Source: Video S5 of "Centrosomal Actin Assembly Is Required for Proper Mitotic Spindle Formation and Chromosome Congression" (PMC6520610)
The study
The authors film actin and microtubules together in cultured mammalian cells entering mitosis, and test whether and how actin filaments take part in spindle formation and chromosome alignment.

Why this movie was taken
It is part of the basic description of actin dynamics in dividing cells, filmed at high time resolution and also used for kymographs. It shows NIH 3T3 mouse fibroblasts in prometaphase, imaged live by confocal microscopy; no drug treatment is mentioned. Cells stably express a shuttling actin chromobody (sAC, an anti-actin nanobody that labels endogenous actin in cytoplasm and nucleus; green) and low-level mCherry-β-tubulin (microtubules; red). DNA is not labelled. Three panels, left to right: sAC alone, β-tubulin alone, merge. The printed clock (min:s) runs from 00:00 to 01:39; with about 497 distinct frames, this is roughly 0.2 s per frame (estimated). Scale bar 5 µm.

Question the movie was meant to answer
How are actin filaments and microtubules arranged relative to each other, in space and in time, while the mitotic spindle forms?

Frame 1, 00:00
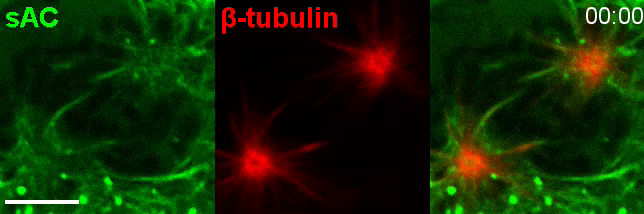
This mouse fibroblast is building its mitotic spindle. Two centrosomes nucleate microtubules, whose dynamic plus ends are known to probe the cytoplasm, capture kinetochores and, with motors, drive chromosomes toward alignment. Actin is best known at this stage for the contractile cortex that rounds the cell and helps position centrosomes. The experiment asks whether actin filaments also work inside the forming spindle, and whether they precede, follow or merely lie beside microtubules.

The cell is in prometaphase with its poles already separated: β-tubulin marks two asters about 10 µm apart, with few microtubules spanning the gap, so a dense bipolar spindle is not yet visible in this optical section. The chromosomes probably occupy the dark region between the poles, though DNA is unlabelled. The chromobody reports actin as a meshwork with bright puncta at the cell periphery, as a haze with fine filaments around both asters, and as long, curved cables entering the space between them. One cable arcs from beside one pole toward the other, extending beyond the clearly detectable microtubules. Another follows a prominent microtubule bundle from the same aster. Actin and microtubules therefore share territory and partly align, but one frame cannot show which came first or whether they are physically linked.

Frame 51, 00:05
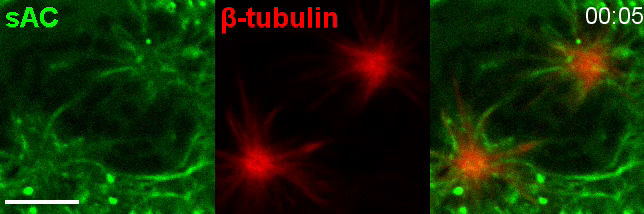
Actin reorganizes within seconds while the microtubule scaffold largely holds. The two β-tubulin asters keep their separation, and the thick microtubule bundle from the lower pole persists, yet the actin signal alongside and beyond it fades. At least there, actin and microtubules do not turn over as a fixed unit.

Elsewhere actin builds up. A short branch beside the heavy peripheral cable lengthens within about 3 s into a strand lining the dark, probably chromosome-occupied region. The heavy cable itself remains, and its near end now curves more clearly toward the lower aster. Around that pole, the haze becomes more distinctly filamentous. The arc between the poles persists but thins, reaching closer to the cable beside the upper pole.

The branch lengthens by roughly 0.5 µm/s, a rate compatible with formin-driven assembly in other cells, but a preformed bundle sliding or tilting into the optical section could look the same. No new microtubule is clearly visible along this strand, so it probably does not need a thick microtubule track.

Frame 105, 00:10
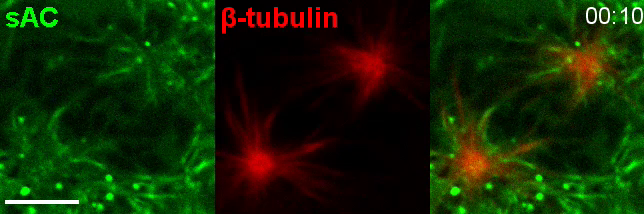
The cell dismantles its thickest actin cable within about 5 s, while both microtubule asters stay in place. The chromobody signal along this cable, which borders the dark, probably chromosome-occupied region, thins from about 00:06 and becomes patchy by 00:08. By 00:10 mainly the outermost segment and fragments remain. Fading in place with one end surviving suggests severing and depolymerization, perhaps by cofilin, although part of the cable may have left the optical section.

Loss is selective: the neighbouring strand persists although its link to the cable weakens, and a second, roughly parallel strand appears beside it from about 00:08.

Between the poles, actin briefly forms a bridge: around 00:05–00:06 the arc from the lower aster meets the cable beside the upper pole, before β-tubulin is detectable in the gap. The arc then recedes to a bright stub with only a faint thread beyond it. A microtubule bundle has lain along the arc's pole-side half from the start and still follows the stub; in the gap, β-tubulin rises from near background only from about 00:08. Actin therefore precedes detectable microtubules across that stretch, but the optical section is too thin to establish guidance.

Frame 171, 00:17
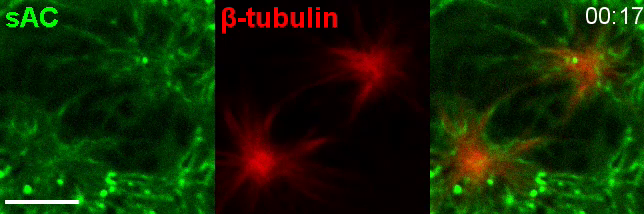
The two half-spindles are becoming linked by microtubules while actin on the same route is dismantled at both ends. The faint β-tubulin arc seen at 00:10 sharpens from about 00:12 into a thin, curved bundle joining the asters, and a microtubule bundle from the upper pole reaches further into the space between them. Meanwhile the actin stub beside the lower aster breaks in its middle from about 00:12–00:13, detaching a short outer segment, about 1 µm long, that dims but is still visible on the microtubule path at 00:17; a faint thread extends from it across the gap. The actin cable beside the upper pole fades by about 00:15. A break in the middle suggests severing. Actin occupied this route before the clear microtubule bundle, which does not need a bright, continuous actin cable to persist. Guidance remains unproven, since microtubules could have bent into the optical section.

Actin turnover is not simple loss. A long strand becomes distinct on the outer side of the upper aster, extending beyond its detectable microtubules. The paired peripheral strands persist, and by 00:17 their bases again join brighter actin at the cell edge, probably through local assembly.

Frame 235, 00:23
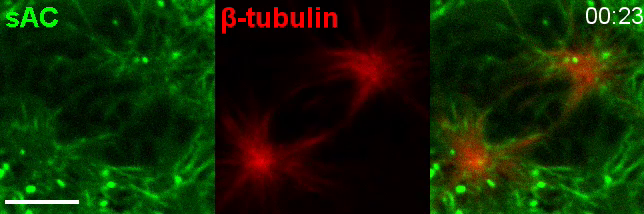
The half-spindles gain a second microtubule connection. The bundles reaching inward from the two poles leave a gap of about 2 µm at 00:17; faint β-tubulin bridges it by about 00:21 and is clearer by 00:23. Growth from both sides could close the gap this fast, as could microtubules bending into the optical section. Overlapping antiparallel microtubules could crosslink here, but with DNA unlabelled, the bundles might instead end at kinetochores. The earlier arc persists, more diffuse.

Actin follows the lower pole's bundle, becoming a more distinct strand along its flank, but no continuous cable is visible across the gap before microtubules link. Unlike the first arc, this route gives no sign that actin leads, so a visible actin track is probably not a general requirement.

At the periphery, the paired actin strands lose signal at their shared inner tip from about 00:19 while their bases stay bright, and by 00:23 they are separate. This suggests unbundling or disassembly from the inner end, unless the tips tilted out of focus.

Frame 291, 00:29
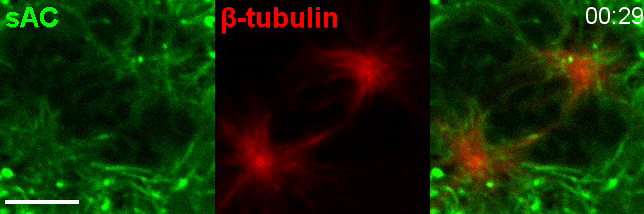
Actin along the second microtubule connection is being shortened while the microtubules stay. The strand flanking the lower pole's bundle loses its pole-side part from about 00:25, leaving a short outer segment about 4 µm from the pole. That segment does not fade: it brightens until about 00:26 and stays bright to 00:29, sitting on the thickest stretch of β-tubulin. One explanation is disassembly near the pole with stable or captured actin farther out; tilting of the pole-side part out of focus is another. On the first route the stub instead broke in its middle, so no single pattern of loss holds. The first microtubule arc is now discontinuous, so that link was either transient or has left the optical section.

Actin around the lower aster also turns over: one short radial filament fades by about 00:25 as a neighbouring spike becomes distinct, reaching roughly 1 µm farther into the dark region, probably by new assembly.

At the periphery, a strand pointing toward this aster sharpens into a long, partly doubled bundle, while one of the separated pair farther out becomes indistinct. Actin is being redistributed among bundles rather than uniformly lost.

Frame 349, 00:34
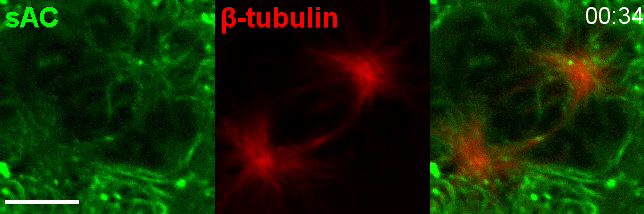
Actin is entering the space between the poles again, this time across rather than along the microtubules. From about 00:31–00:32 a strand, roughly 2–3 µm long, becomes visible inward of the upper aster, and by 00:34 its upper part curves toward that aster. It crosses the faint β-tubulin fibres there at an angle and has no matching microtubule bundle, so it probably does not rely on one as a track. It runs between dark bodies that are probably chromosomes and may be hugging one of them. Its length appears almost at once rather than extending from one end, which fits bundling of existing filaments or drift into the optical section at least as well as tip growth.

The microtubule link between the poles holds as a smooth, bowed bundle. The short actin segment on it keeps its brightness and its position about 4 µm from the lower pole, so actin can stay on this bundle for many seconds.

Spikes around the lower aster blur, while the nearby doubled peripheral bundle loosens into several dimmer strands, probably by unbundling or tilting.

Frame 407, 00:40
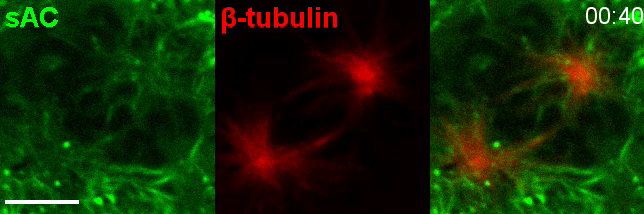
The half-spindles regain microtubules on the flank where the first arc ran, the inward side of the array, giving it a more spindle-like, bowed outline. From about 00:36, a bundle from the upper aster sharpens there and by 00:40 curves farther toward the lower pole, while the older link persists opposite, fainter near the upper aster. Growth and bundling could explain this, as could bending into the optical section. No continuous actin cable reappears on this flank beforehand, unlike at the start, so renewed microtubules here do not need one.

On the older link, the actin segment loses about half its signal between 00:35 and 00:39 but does not clear. It stays on the thick stretch of β-tubulin about 4 µm from the lower pole and by 00:40 looks longer and fainter, suggesting partial disassembly or spreading along the bundle rather than a new round of assembly. The crossing strand near the upper aster shortens into a hook around a dark, probably chromosomal body.

A bright actin punctum appears beside the lower aster around 00:38 and stays, perhaps an actin patch or vesicle. The peripheral cable loses its basal stretch while its middle persists, consistent with local disassembly or tilting.

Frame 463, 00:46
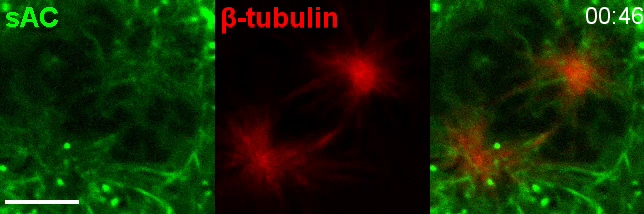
The cell clears the actin hook inward of the upper aster while that aster's microtubules persist. The hook breaks into short pieces by about 00:42 and is barely distinct by 00:46, so this crossing actin was short-lived. Actin on the aster's outer side also turns over: the short spike is longest around 00:42–00:43, then shrinks toward a punctum, as a longer, curved filament farther along the aster's edge becomes distinct. Local disassembly alongside new assembly is likely, but filaments tilting through the optical section could contribute.

The older microtubule link persists, thick near the lower pole and thin toward the upper. Its flanking actin is now a short, clearer strand, still not spanning the gap. The newer inward arc shows no clear further growth, so closure on that side is unproven.

At the periphery, the doubled cable splays into thinner, curved filaments, and one appears to meet the upright edge cable, forming a fork. Unbundling and re-crosslinking probably remodel this network, with sliding or branching as alternatives.

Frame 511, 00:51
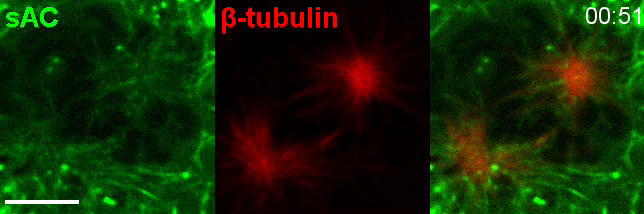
Actin now lines the upper aster's inward-pointing microtubules, while the main link between the half-spindles weakens. A short actin strand already beside this aster at 00:46 becomes a longer, gently curved one by about 00:48 and persists to 00:51, lying roughly along a β-tubulin bundle aimed toward the lower pole. Here the microtubules were present before the longer actin strand, so they could have guided or anchored it; bundling or tilting into the optical section would look similar.

The older microtubule link persists near the lower pole but loses clear continuity with the upper aster, while its flanking actin dims to a faint remnant. Unlike on earlier occasions, both polymers fade here, so depolymerization and a shared shift out of focus are both plausible.

The peripheral actin fork comes apart around 00:49–00:50, so that connection was brief. Near the lower aster, the splayed filaments lie more parallel by 00:51, probably through re-bundling. An actin punctum appears beside the upper aster around 00:47 and stays, possibly a patch or vesicle.

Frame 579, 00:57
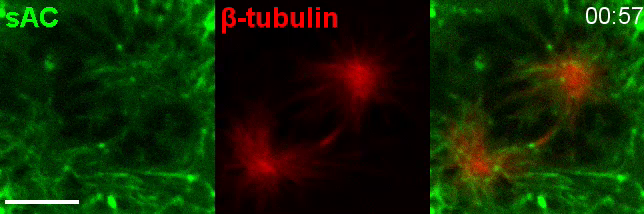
Actin is returning to the main link between the half-spindles as its microtubules regain continuity. From about 00:55 the β-tubulin segment on this link lengthens and by 00:57 curves toward the upper aster, so the weakening I described at 00:51 was at least partly reversed, by regrowth or a return into the optical section. Around 00:56–00:57 an actin strand sharpens from the lower aster to a bright punctum, strongest at the pole-side end of the bright β-tubulin segment, where β-tubulin is fainter. This is the first clear new build-up of actin on a route microtubules already held.

Beside the upper aster, the inward actin strand breaks up between about 00:54 and 00:56, leaving a punctum at the aster's edge. By 00:57 a new strand lines a neighbouring microtubule bundle that was already there, again suggesting that microtubules can template or capture actin. The punctum outside this aster gains a thin actin tail, perhaps a filament nucleated or anchored there.

Near the lower aster, the parallel filaments give way to one long, straight cable reaching the cell edge, probably by bundling with selective loss.

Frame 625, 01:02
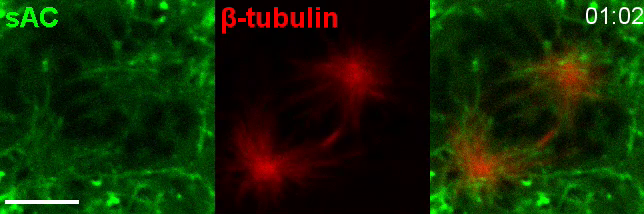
Actin shifts from the main microtubule link to the outer flanks of the asters. The strand and punctum on the link fade by about 01:00, while the β-tubulin segment persists and its curved connection to the upper aster holds. This is another short actin episode on a longer-lived microtubule route, so continuous actin is not needed to keep that bundle in place.

Beside the upper aster, the actin strand lining pre-existing microtubules becomes longer and more continuous by 01:02, reaching past their clearest signal. Microtubules may anchor or template filaments here, with formin-driven elongation or bundling extending them; drift into the optical section is an alternative. The punctum at the aster's inner edge disperses by about 01:00.

From about 00:59, a thin actin spike becomes distinct above the lower aster, approaching the isolated punctum beyond it, possibly a nucleation or anchoring site. Meanwhile the long, straight peripheral cable thins and becomes patchy, consistent with severing or unbundling, or tilting out of focus.

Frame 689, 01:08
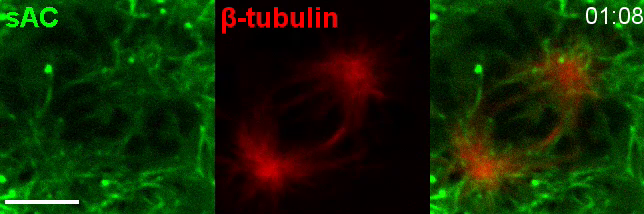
The half-spindles now look linked along both flanks, giving the array a more closed, spindle-like outline. On the older link, β-tubulin spreads from a short, bright segment into a smooth arc continuous with the upper aster by 01:08. On the opposite flank, the route of the first arc, fibres from the upper aster curve faintly toward the lower pole from about 01:06. Growth and bundling could do this, as could bending into the optical section. In this interval no continuous actin cable is seen on either route before its microtubules curve in.

The actin spike from the lower aster becomes a curved filament ending at the isolated punctum, which brightens from about 01:04, while its aster-side base fades. This strengthens the idea that the punctum nucleates or anchors actin, though a vesicle trailing an actin tail would look similar.

Beside the upper aster, the long actin strand breaks into a shorter piece and puncta while microtubules persist there. The straight peripheral cable has largely gone by 01:04, as filaments at the cell edge beside the upper aster grow more distinct, probably through local disassembly and reassembly.

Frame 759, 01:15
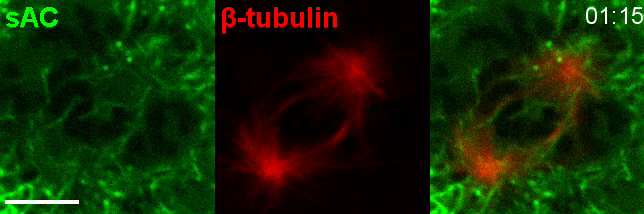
Actin now joins the inward flank of the forming spindle, growing from beside the lower aster along microtubules from the upper one. β-tubulin sharpens there first, from about 01:11, into a bundle whose signal weakens toward the lower aster. A small actin punctum beside that aster then becomes a short spike around 01:12, and its far end advances toward the upper aster at roughly 0.7 µm/s, making by 01:15 a curved strand about 3 µm long that overlaps the bundle. Microtubules therefore lead on this route at this time and may guide the actin. Growth from a punctum fits local nucleation, by Arp2/3 or a formin, better than drift into focus, though tilting is not excluded.

Actin also returns along the older link: from about 01:09 a strand flanks its outer side and continues toward the upper aster through a stretch where β-tubulin is faint. A thin, straight filament becomes distinct near that aster's outer microtubules by 01:14–01:15. Meanwhile the isolated punctum and its tail dim and the tail's base disappears, so that possible anchor did not keep the filament stable, unless both left focus. The upright edge cable also fades, probably through local disassembly.

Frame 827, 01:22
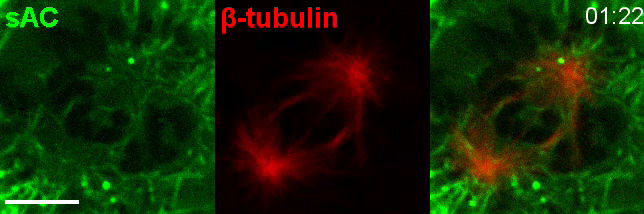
The upper aster's microtubules now split into two paths: some follow the curved link to the lower pole, while a straighter bundle runs past it into the dark, probably chromosome-occupied region outside. This second bundle is only a trace at 01:15 but distinct from about 01:18, extending roughly 3 µm beyond the split; growth, bundling or tilting into the optical section could explain it. No matching actin strand precedes it. From about 01:21, fine straight fibres from the lower aster also enter the space between the poles, probably searching for chromosomes or opposing microtubules.

Actin on the older link stays fairly continuous until about 01:20, then dims as its microtubules persist, another limited actin episode. On the inward flank, the actin strand loses its lower-aster end by about 01:21, leaving a shorter, fainter outer piece on the bundle. This resembles the pole-side loss on the older link at 00:25, so any bridging was brief.

Near the lower aster, compact actin bodies appear by about 01:18 and persist, possibly patches or vesicles. Edge filaments beyond the link reorganize into a crossing network, while puncta around the upper aster dwindle, leaving one bright.

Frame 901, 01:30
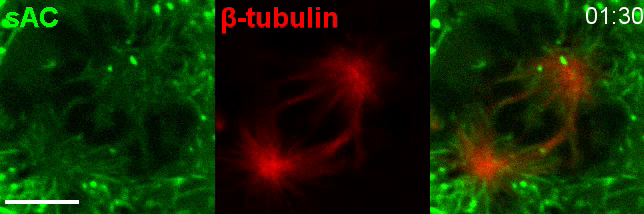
The main link between the half-spindles consolidates while actin on it condenses into a patch. β-tubulin becomes more continuous from the lower pole's thick bundle through the split to the upper aster, and the straighter bundle past the split persists, slightly dimmer by 01:30. From about 01:23 actin gathers where the link meets the lower aster's fibres, about 4 µm from the pole, is brightest near 01:27, then shrinks to a small punctum. These microtubules were already there, so they probably captured or locally nucleated this actin; a vesicle on them would look similar.

A third, finer microtubule connection forms across the space between the poles: by about 01:23–01:25 a straight, thin fibre from the lower aster reaches fibres of the upper one, and it is still visible at 01:30. No actin cable matches it. On the inward flank, the upper aster's arc loses its curved end toward the lower pole by about 01:28–01:30. That closure was therefore transient, through microtubule shortening or tilting out of the optical section.

Actin around the lower aster becomes a fan of fine filaments overlapping its microtubules from about 01:26, while the crossing edge network simplifies into strands running along the cell edge.

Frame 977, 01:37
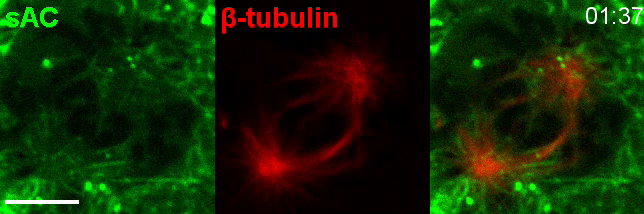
The main link between the half-spindles matures into one smooth bowed bundle, while a wedge of actin signal enters the space it encloses. β-tubulin on the link evens out from the lower pole to the upper aster by about 01:35–01:37. The straighter bundle past the split dims only modestly and now meets outer fibres of the lower aster at an angle, so a fainter second microtubule path runs outside the link. The fine fibre across the middle fades by about 01:33. The inward flank stays largely open.

From about 01:32, a thin chromobody strand tapers from the inward side of the upper aster toward the middle of this space, longest around 01:35–01:36, with no matching microtubule bundle. It runs between two dark, probably chromosomal lobes, so it may be an actin strand or just a seam of cytoplasm between chromosomes.

Beside the lower aster, the actin fan resolves into fewer, clearer strands by 01:35–01:36, roughly parallel to the link's base, then softens, consistent with brief bundling. The small actin punctum on the link persists. At the site of the isolated punctum that dimmed after 01:11, a faint streak condenses by about 01:32 into a bright punctum, so this site probably recruits actin repeatedly.

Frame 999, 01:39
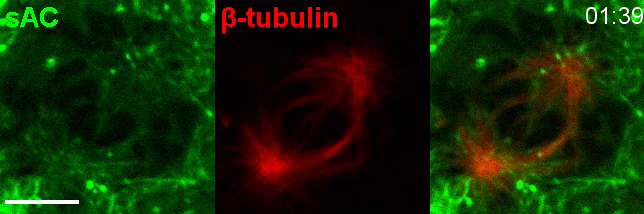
The cell again sheds actin from the base of the main link while the microtubules stay. The actin strands running parallel to the link near the lower aster fade within about 1–2 s, leaving the small punctum and a diffuse haze, while the smooth β-tubulin bow is unchanged. Rapid disassembly or unbundling fits, as does tilting out of focus.

On the inward flank, the upper aster's microtubules curve more clearly toward the lower pole by 01:39, so this side may be starting to close again, without a continuous actin cable leading. The strand inside the enclosed space persists but dims. Very faint β-tubulin appears near it again; because a fine microtubule fibre crossed this same space until about 01:31, neither polymer can be called first here.

Over the whole movie, actin and microtubules repeatedly share routes, with either appearing first. Actin on the main link comes and goes over a few seconds to nearly half a minute as the bundle outlasts it, suggesting transient interaction rather than a fixed scaffold; whether spindle assembly needs it requires perturbation.

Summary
This fibroblast was assembling a bipolar spindle from two asters, within an actin network that remodels in seconds. Microtubules form the longer-lived framework. They are known to search for kinetochores and opposing microtubules. DNA is unlabelled here, but chromosomes exclude the chromobody in DNA-labelled cells of the same study, so the dark bodies are probably chromosomes.

At 00:00 few microtubules spanned the poles, while actin formed long cables around and between them and briefly bridged the poles by 00:06. By 00:17–00:23 β-tubulin linked the half-spindles along two flanks. The first flank's link was intermittent: broken by 00:29, partly rebuilt around 00:40, near closure at 01:08–01:15, receding by 01:30 and curving in again at the end. The second weakened around 00:51, recovered from 00:57 and became a smooth bowed bundle by 01:37–01:39. A fine third fibre crossed the middle at about 01:23–01:31.

Chromobody-labelled strands repeatedly appeared along this array and faded while microtubules persisted, as cell-edge bundles split and regrouped. Rapid assembly, severing and bundling probably drive this turnover, but filaments moving through the optical section must contribute to some changes.

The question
The movie answers partly. In space, actin surrounds both asters, lines some microtubule bundles and also forms strands without a matching bundle (00:34), although some strands lie between chromosome-like bodies and could be seams of cytoplasm (01:35). In time, there is no fixed order. On the first flank actin crossed the gap several seconds before β-tubulin rose there (from about 00:08), although microtubules already lay along the arc's pole-side half. Microtubules came first beside the upper aster (00:46–00:51) and when the first flank re-formed (01:11–01:15), where actin then grew along them from beside the lower aster. On the main link, actin episodes were shorter than the bundle's lifetime but varied: one segment lasted from about 00:23 to about 00:50, others only seconds (00:56–01:00) or about ten seconds (01:09–01:21). Actin and microtubules therefore share routes transiently. One cell, one optical section and no perturbation cannot establish guidance, physical linkage or a requirement for actin.

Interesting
1. The poles draw together throughout, from about 10.5 µm at 00:00 to nearly 9 µm by 00:51 and about 8.3 µm at 01:39. Their axis turns by roughly 8–10°, mostly between 00:51 and 01:15. Inward forces from linking microtubules or motors could do this. I am fairly sure of the change in this plane but unsure of its cause, since tilt would shorten it too. Three-dimensional centrosome tracking, with motor or actin inhibition, would test it.

2. Actin on microtubule routes was lost unevenly: twice from the lower-pole side (00:25, 01:20) and once by a break in the middle (00:12). The outer segment left at 00:25 stayed about 4 µm from the pole on the thickest β-tubulin. Local severing, or stabilization by microtubules, could explain this. Confidence is low to moderate; kymographs from many cells, volumetric imaging and cofilin depletion would help.

3. Actin puncta sat at filament ends (00:57–01:08), one seeded a growing strand (01:11–01:15), one site brightened twice (01:07, 01:33), and a patch condensed on the main link (01:23–01:30). These could be nucleation sites, anchors or actin-coated vesicles. In HeLa cells Arp2/3 builds actin around centrosomes mainly at mitotic exit (PMC6545563), so abundant actin there already in prometaphase is notable. Confidence in the puncta's nature is low; co-imaging formins, Arp2/3 and membrane markers, with selective inhibitors, could separate these options.

